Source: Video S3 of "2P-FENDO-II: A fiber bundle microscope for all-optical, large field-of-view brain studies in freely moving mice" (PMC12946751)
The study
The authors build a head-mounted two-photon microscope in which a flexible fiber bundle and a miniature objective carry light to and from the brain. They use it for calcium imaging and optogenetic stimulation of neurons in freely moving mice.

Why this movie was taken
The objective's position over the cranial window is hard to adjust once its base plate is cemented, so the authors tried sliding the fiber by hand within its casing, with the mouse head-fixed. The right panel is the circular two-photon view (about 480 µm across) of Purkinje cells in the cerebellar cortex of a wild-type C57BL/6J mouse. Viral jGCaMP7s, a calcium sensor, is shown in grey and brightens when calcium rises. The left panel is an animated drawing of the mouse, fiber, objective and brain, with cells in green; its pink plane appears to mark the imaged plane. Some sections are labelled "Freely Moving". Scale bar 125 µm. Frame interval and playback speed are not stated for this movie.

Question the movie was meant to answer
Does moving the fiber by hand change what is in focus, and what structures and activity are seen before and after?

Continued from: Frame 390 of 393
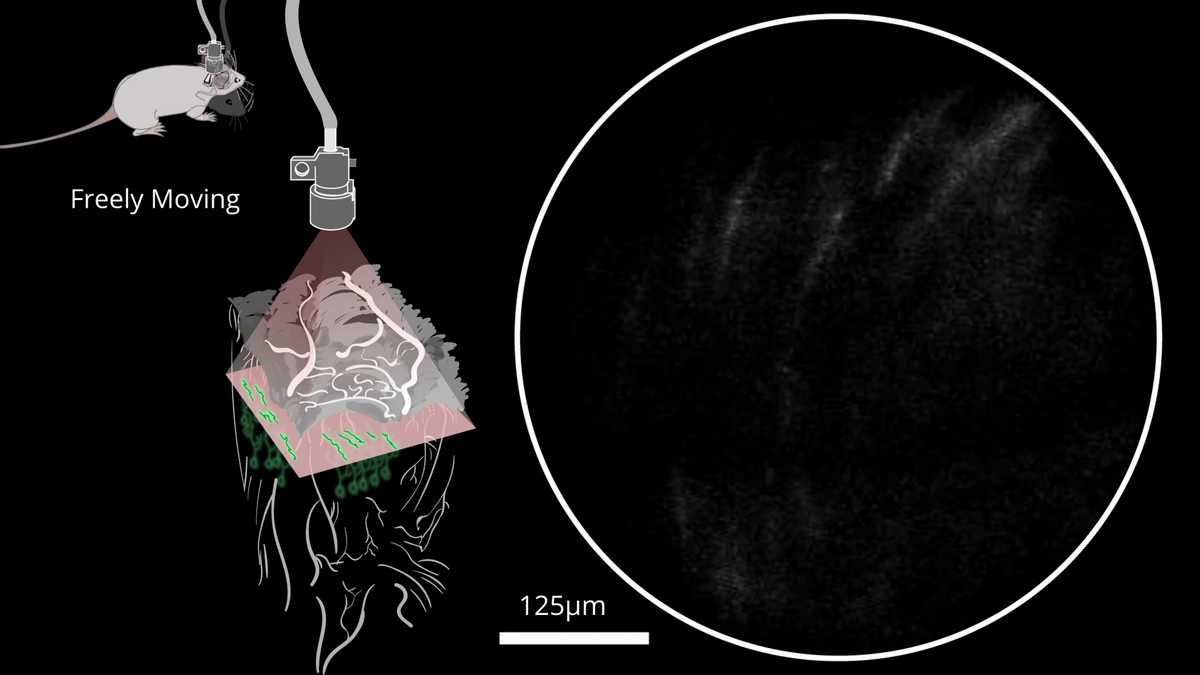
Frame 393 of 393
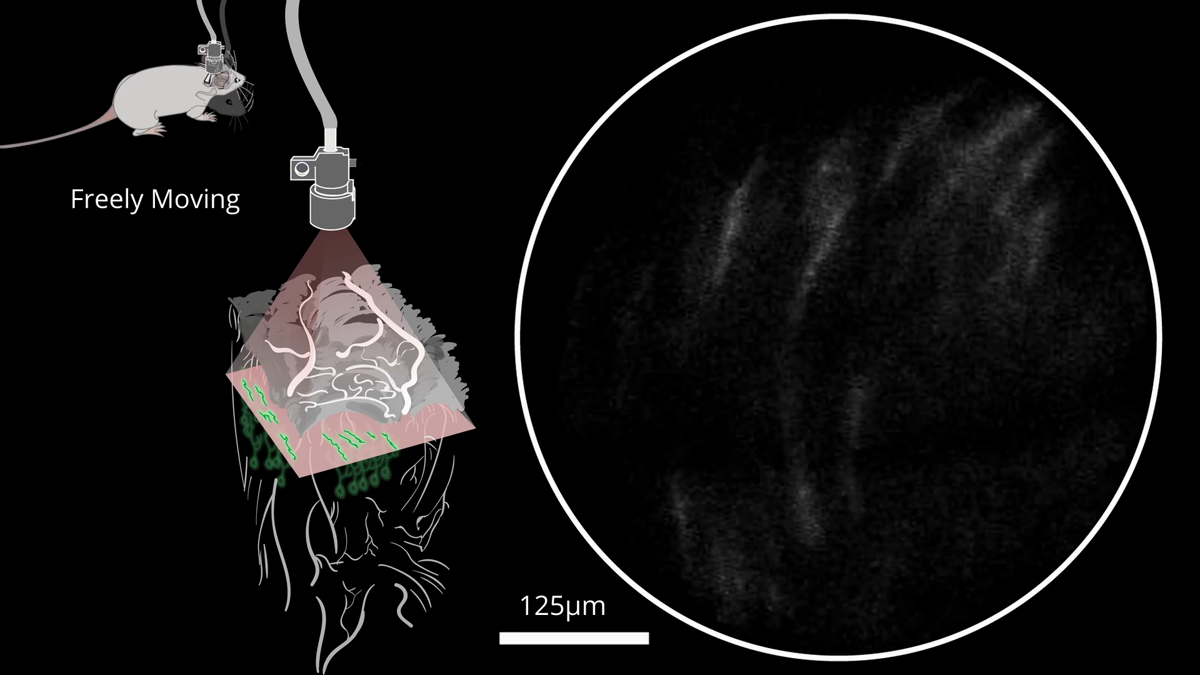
Different Purkinje dendrites continue to brighten at different moments, most likely as separate calcium rises. jGCaMP7s increases in a band on one side of the upper field at frame 391 and changes little afterward, while a lower-field band climbs to 392 and falls back at 393. Just then the central line's upper part brightens, a short band beside its lower stretch nearly triples from close to background, and bands at the opposite edge strengthen. Opposite changes within one frame argue against a purely global brightness shift. Abrupt filling along a band fits complex spikes, though small local depth shifts could mimic it.

The central line's upper part dims at 391 while the far end of its lower stretch is already brightening, further supporting two trees end to end.

The movie ends with dendrites in view where the movie first showed somata. This fits refocusing by sliding the fiber, but the shift itself was never imaged: stills and a dissolve stand in for it. The different compartments also prevent direct comparison of activity before and after.

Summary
Purkinje cells stack their compartments by depth: somata form one thin layer, and flat dendritic trees rise above it into the molecular layer. Focal depth therefore decides what jGCaMP7s reports. Only two stretches are live recordings, both labelled mainly "Freely Moving". In the first (frames 29–88), round somata stay in focus despite jitter of up to about 5 µm, while nearby oblique streaks, probably dendrites just off the plane, brighten from about 38 to 64 with a modest rise in neighbouring somata. Its last image (frame 89) is then held to 193 under "Head Fixed". From 194 to about 211 it dissolves into a dendritic image, held from 212 to 336, which is identical to frame 380 of the later recording. In that second recording (337–393), individual bands brighten and fade at different frames, with some shared changes. These are probably dendritic calcium rises. They fit climbing-fiber-driven complex spikes, but field-wide haze and small movements complicate the later frames.

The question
The movie answers this partly. The two freely moving recordings sample different depths: somata in the first, dendritic bands throughout the second, as expected if the plane moved up into the molecular layer of about the same region. However, no live image was shown under head fixation or during the pull. The stills are moments taken from the freely moving recordings, so the shift's size, speed and immediate stability cannot be measured, and its link to the hand rests on the drawing and labels. The dendritic plane does hold through the second recording. Activity is answered less well. Somata and nearby streaks change modestly before, while separate dendrites flicker after, but different compartments are being compared, without a stated time scale, so fiber sliding cannot be said to alter firing.

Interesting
1. Dendritic trees mostly brighten at different times (337–365, 391–393), yet at frame 346 most bands rise together for about one frame while one far band and the spaces between bands barely change. Climbing-fiber input may be partly synchronous here, as in other awake-mouse recordings (PMC3411825). I am moderately confident of the staggering, less of the cause of the shared event, which could include depth movement. Motion-corrected traces with a calcium-independent reference marker, plus electrical recording, would test it.

2. The central line is close to 300 µm long, about twice the average mouse Purkinje arbor width (143 ± 31 µm, PMC11999696). It lights as a whole at some frames (354, 367, 386) but mainly in its upper 130–140 µm at others (346, 365, 382). I favour two trees end to end, with moderate confidence. A depth stack or sparse labelling that traces each band to its soma would decide.

3. Dendrites fill the lower field where few somata were seen, and bands tilt near the former soma row. The folium's curvature could take some somata off the first plane and turn the trees. This is plausible but untested; a volume scan with post-mortem anatomy would show it.

